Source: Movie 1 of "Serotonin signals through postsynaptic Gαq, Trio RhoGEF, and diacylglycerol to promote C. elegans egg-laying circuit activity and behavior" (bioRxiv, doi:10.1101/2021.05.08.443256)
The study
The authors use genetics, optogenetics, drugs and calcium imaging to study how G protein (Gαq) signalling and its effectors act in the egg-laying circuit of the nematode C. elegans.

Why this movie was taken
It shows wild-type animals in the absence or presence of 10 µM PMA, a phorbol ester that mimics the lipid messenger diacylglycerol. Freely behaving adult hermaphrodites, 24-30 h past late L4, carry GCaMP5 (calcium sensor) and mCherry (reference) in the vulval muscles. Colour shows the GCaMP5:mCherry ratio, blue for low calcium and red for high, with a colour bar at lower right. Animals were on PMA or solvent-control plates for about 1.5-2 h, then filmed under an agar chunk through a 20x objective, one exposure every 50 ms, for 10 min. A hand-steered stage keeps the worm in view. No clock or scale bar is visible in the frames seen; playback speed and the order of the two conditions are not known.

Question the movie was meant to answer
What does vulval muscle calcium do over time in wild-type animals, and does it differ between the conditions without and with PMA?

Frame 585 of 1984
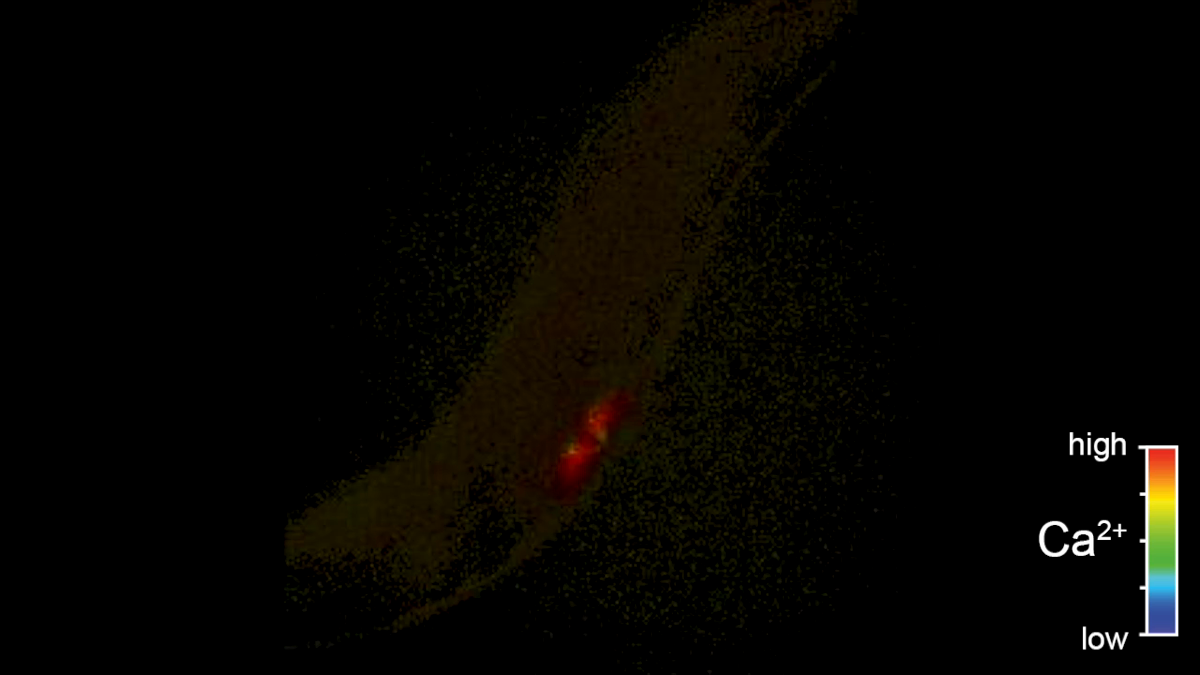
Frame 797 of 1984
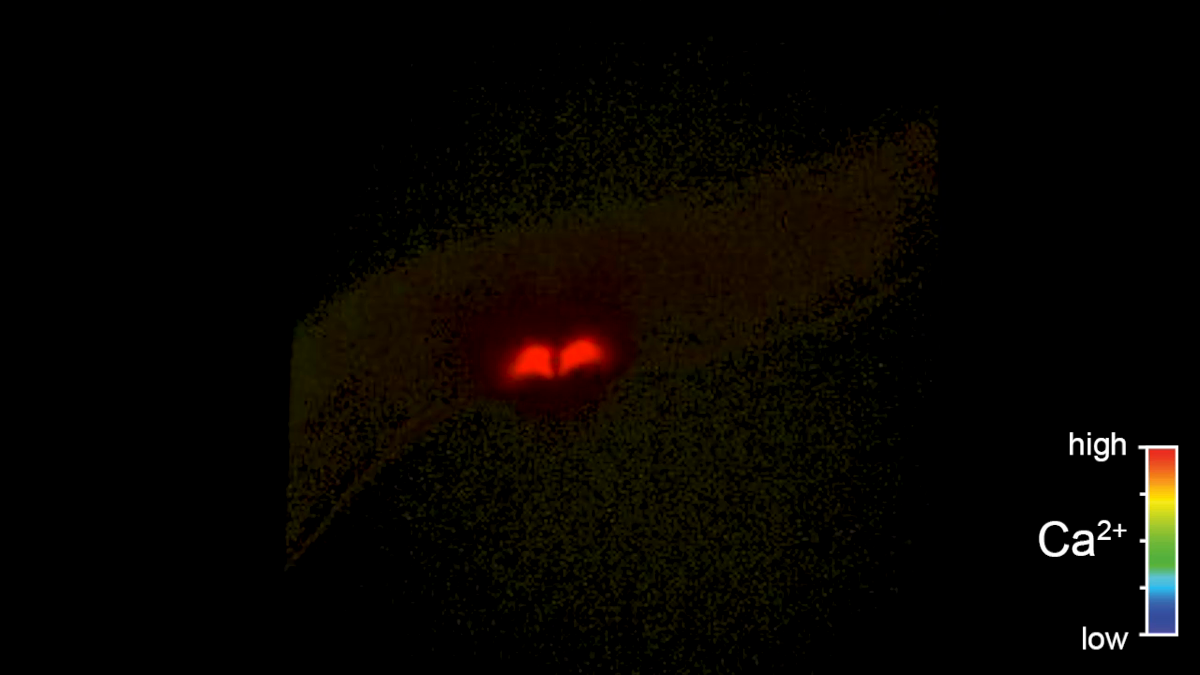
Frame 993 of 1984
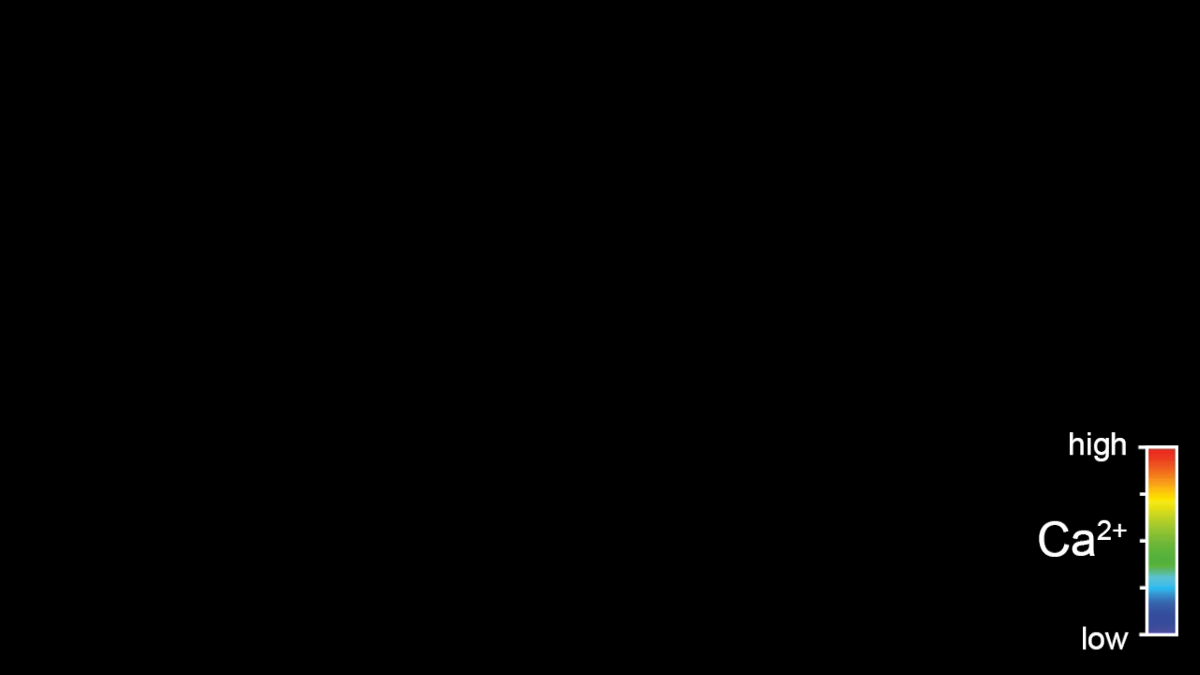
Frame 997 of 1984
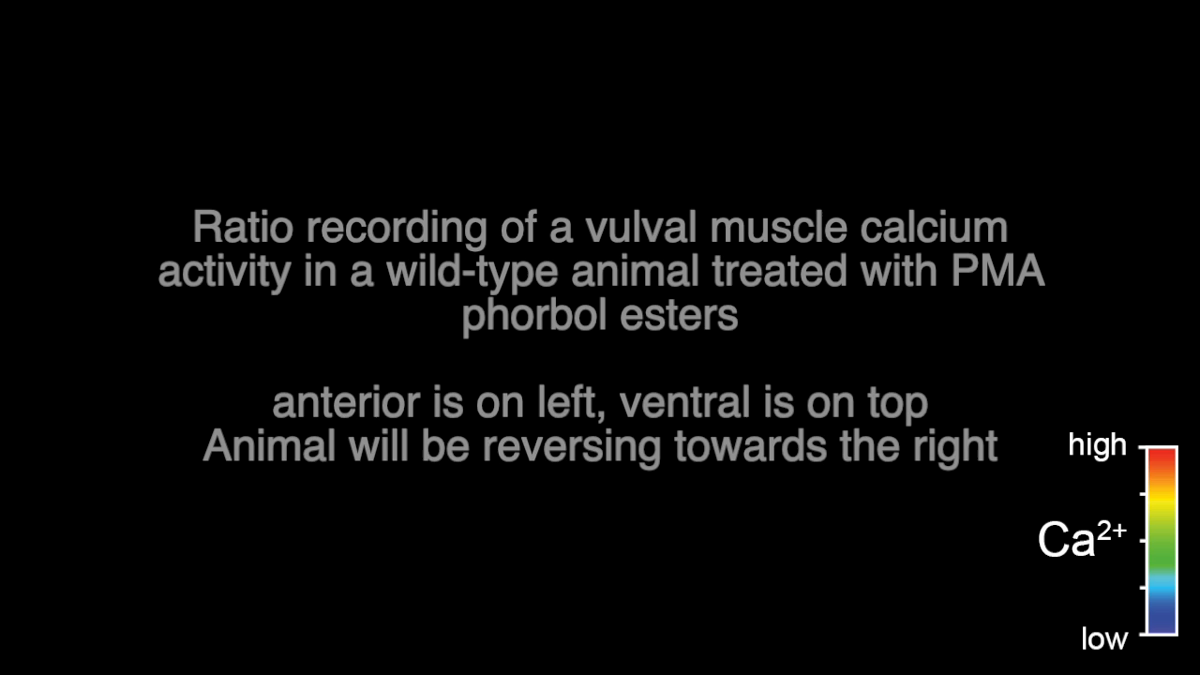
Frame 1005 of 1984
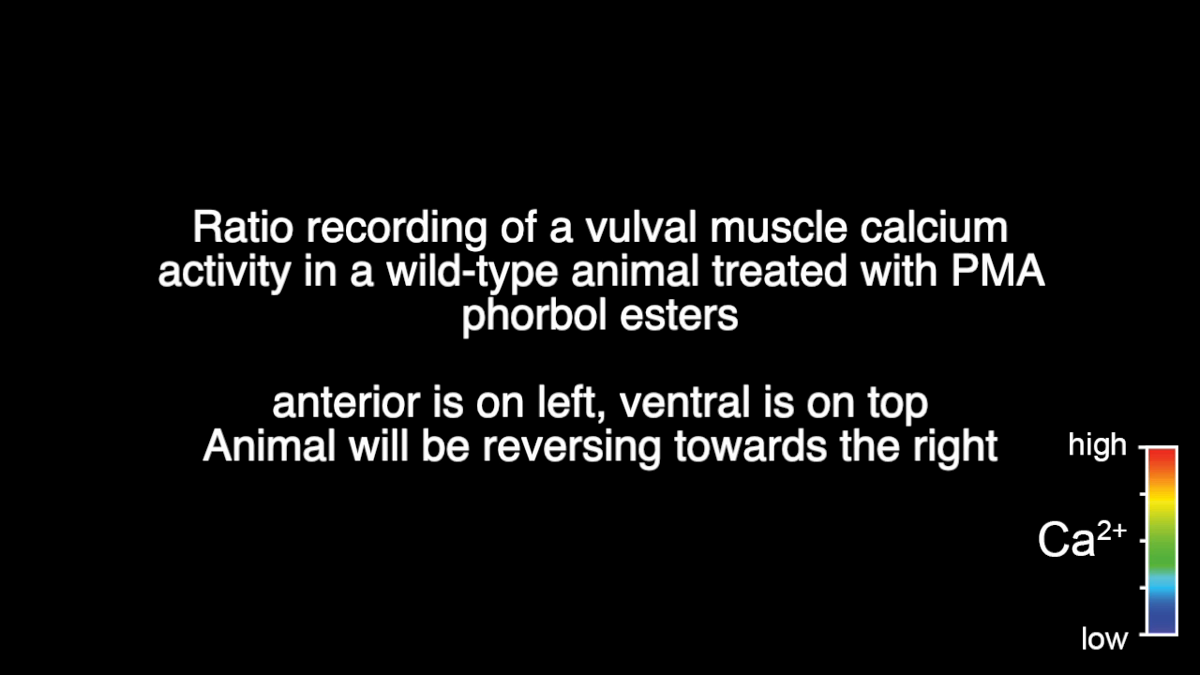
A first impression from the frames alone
Ventral bending may block vulval opening even when both muscle groups are fully active. Both groups reach the display ceiling in several contractions, but they move clearly apart in only three. The joint ceilings without parting (397, 453, 1132, 1415, 1754) all have the vulva on the inside of a ventral bend. The partings come with the vulval region nearly straight (541-566, 793) or on the outside of a curve (1537-1569). The notes treat bending as a trigger of calcium. The same frames allow a mechanical role: a shortened ventral side may resist opening, so posture could gate output downstream of calcium. The clipped scale could hide larger calcium in the opening events, so stronger vm2 recruitment is the main alternative.

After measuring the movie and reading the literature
Vulva opens in strongest contractions, rarely when bent
In these worms the egg-laying opening parted in only 3 of 9 full-colour muscle contractions, which were both the three brightest and the three least bent towards the belly side, so the movie cannot show that bending blocks an equally active muscle, and the link between posture and egg release was published in 2016.

The decisive test, bent and straight contractions at equal calcium, cannot be run on these movies: no matched pair exists and nothing was driven. What follows is association.

The vulva is pulled open by anterior and posterior muscle groups. The proposal was that a ventral bend can stop it opening even when both are fully active. Nine runs in the main movie have both groups at the red ceiling, and 3 of 9 part: 67 and 65 px in the control animal and 91 px under PMA, from about 39 px at rest, or up to about 54 px when convex. At peak brightness these three are also the three least ventrally bent. Movies 2 and 3 each add one parting, outside a curve. So 0 of 5 openings lay in a deep ventral bend.

The premise of equal activity fails. Red marks a clipped ratio; brightness varies beneath it. The same 3 of 9 are the three brightest: 3.3-3.4 times the quiet level against 1.4-2.2. Brightness and posture therefore separate these events equally well, and neither can be ruled out from them alone. Other evidence favours activity. Runs at 397 and 453 are only slightly bent, and 1705 is nearly straight; none parts and all are dim. Both control openings close within 4-8 frames at unchanged posture.

Some measurements run the other way. At widest control parting the halo is 20-23, no higher than in bent PMA contractions. In Movie 3 spacing falls from 61 to 41 px at similar brightness as the body bends ventrally, although quiet muscle there varies as much. Passive shrinkage is strong in the PMA animal (r = -0.84) but weak in control (r = -0.36).

The best explanation is the familiar pair of contraction types. The source reports 1.4 dR/R for egg-laying transients, when vm1 and vm2 contract, and 0.4 for vm1 twitches (Fig. 4B); Fig. 5C marks egg laying mostly on tall peaks. The posture link is published too: in Collins 2016, release transients were about fourfold larger and about 45 degrees earlier in the bend cycle, with ventral body wall more relaxed. That paper suggests body-wall contraction may help expel eggs, the opposite of a block.

Seen: spacing, brightness and curvature in two wild-type animals and one opening in each of two PMA-treated mutants. Inferred: brightness as calcium, and partings as egg-laying contractions. Untested: any mechanical effect of bending. The association is real but already known; the mechanism is unsupported.

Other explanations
1. Ventral bending mechanically resists opening at equal calcium (about 10% as a material contributor). For: 0 of 5 openings in three movies lies in a deep ventral bend, and curvature at peak brightness separates the nine runs perfectly. In Movie 3, at similar S, spacing falls from 61 px (1557, S 584) to 47 (1573, S 597) and 41 (1581, S 569) as the bend turns ventral. Against: quiet muscle in that animal spans about 54-57 px convex to 28-37 px concave, so geometry suffices; near-straight dim runs (397, 453, 1705) do not part; control openings close at unchanged posture.
2. Hue clipping makes weak and strong events look equal: shown; it explains the false premise, not the posture association.
3. Passive geometry alone: accounts for spacing up to about 54 px in the PMA animal, not 65-67 px in near-straight control or 91 px under PMA.
4. Chance sampling of posture: nine runs, two animals in the main movie; cannot be excluded from this movie alone.

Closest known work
Nearest, opened: PMC5142809 (Collins 2016, eLife). Same: vulval muscle transients with egg release are about fourfold larger and start about 225 degrees (180 = ventral relaxed), about 45 degrees earlier than twitches, with ventral body wall more relaxed; twitches are attributed to VA7/VB6 drive on vm1. It suggests body-wall contraction may help compress the uterus and expel eggs, opposite in sign to a block. Differs: phase bins, not curvature against lobe spacing; no test of mechanical resistance in the passages read. Left as new: only a small spacing-versus-curvature measurement, which does not establish a mechanism. Collins & Koelle 2013, cited there for phasing, was not opened (not returned by search). PMC10081309 (opened by passage): egg laying and locomotion speed; no curvature-to-opening test found. PMC12633729: search abstract only, not opened; mechanics of osmolarity, not bending.

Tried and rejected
Geodesic-ring bend angle gave no value in most frames. Skeleton curvature was biased by dark egg-filled regions, with the wrong sign at 1133. First dorsal-edge fit was unstable, replaced by RANSAC. The two-lobe fit failed at 1549-1565 and was redone by component segmentation. The Movie 2 tracker jumped to another red cluster and was re-seeded by hand, leaving 1237-1277, 1333-1465 and 1613-1785 unmeasured. Fits at Movie 2 1533 and Movie 3 1533-1537 caught one lobe and their spacing is not used. Frame-level correlations are autocorrelated and not used as a test. Matched-calcium comparison could not be run. Egg release was not scored because no egg is visible.

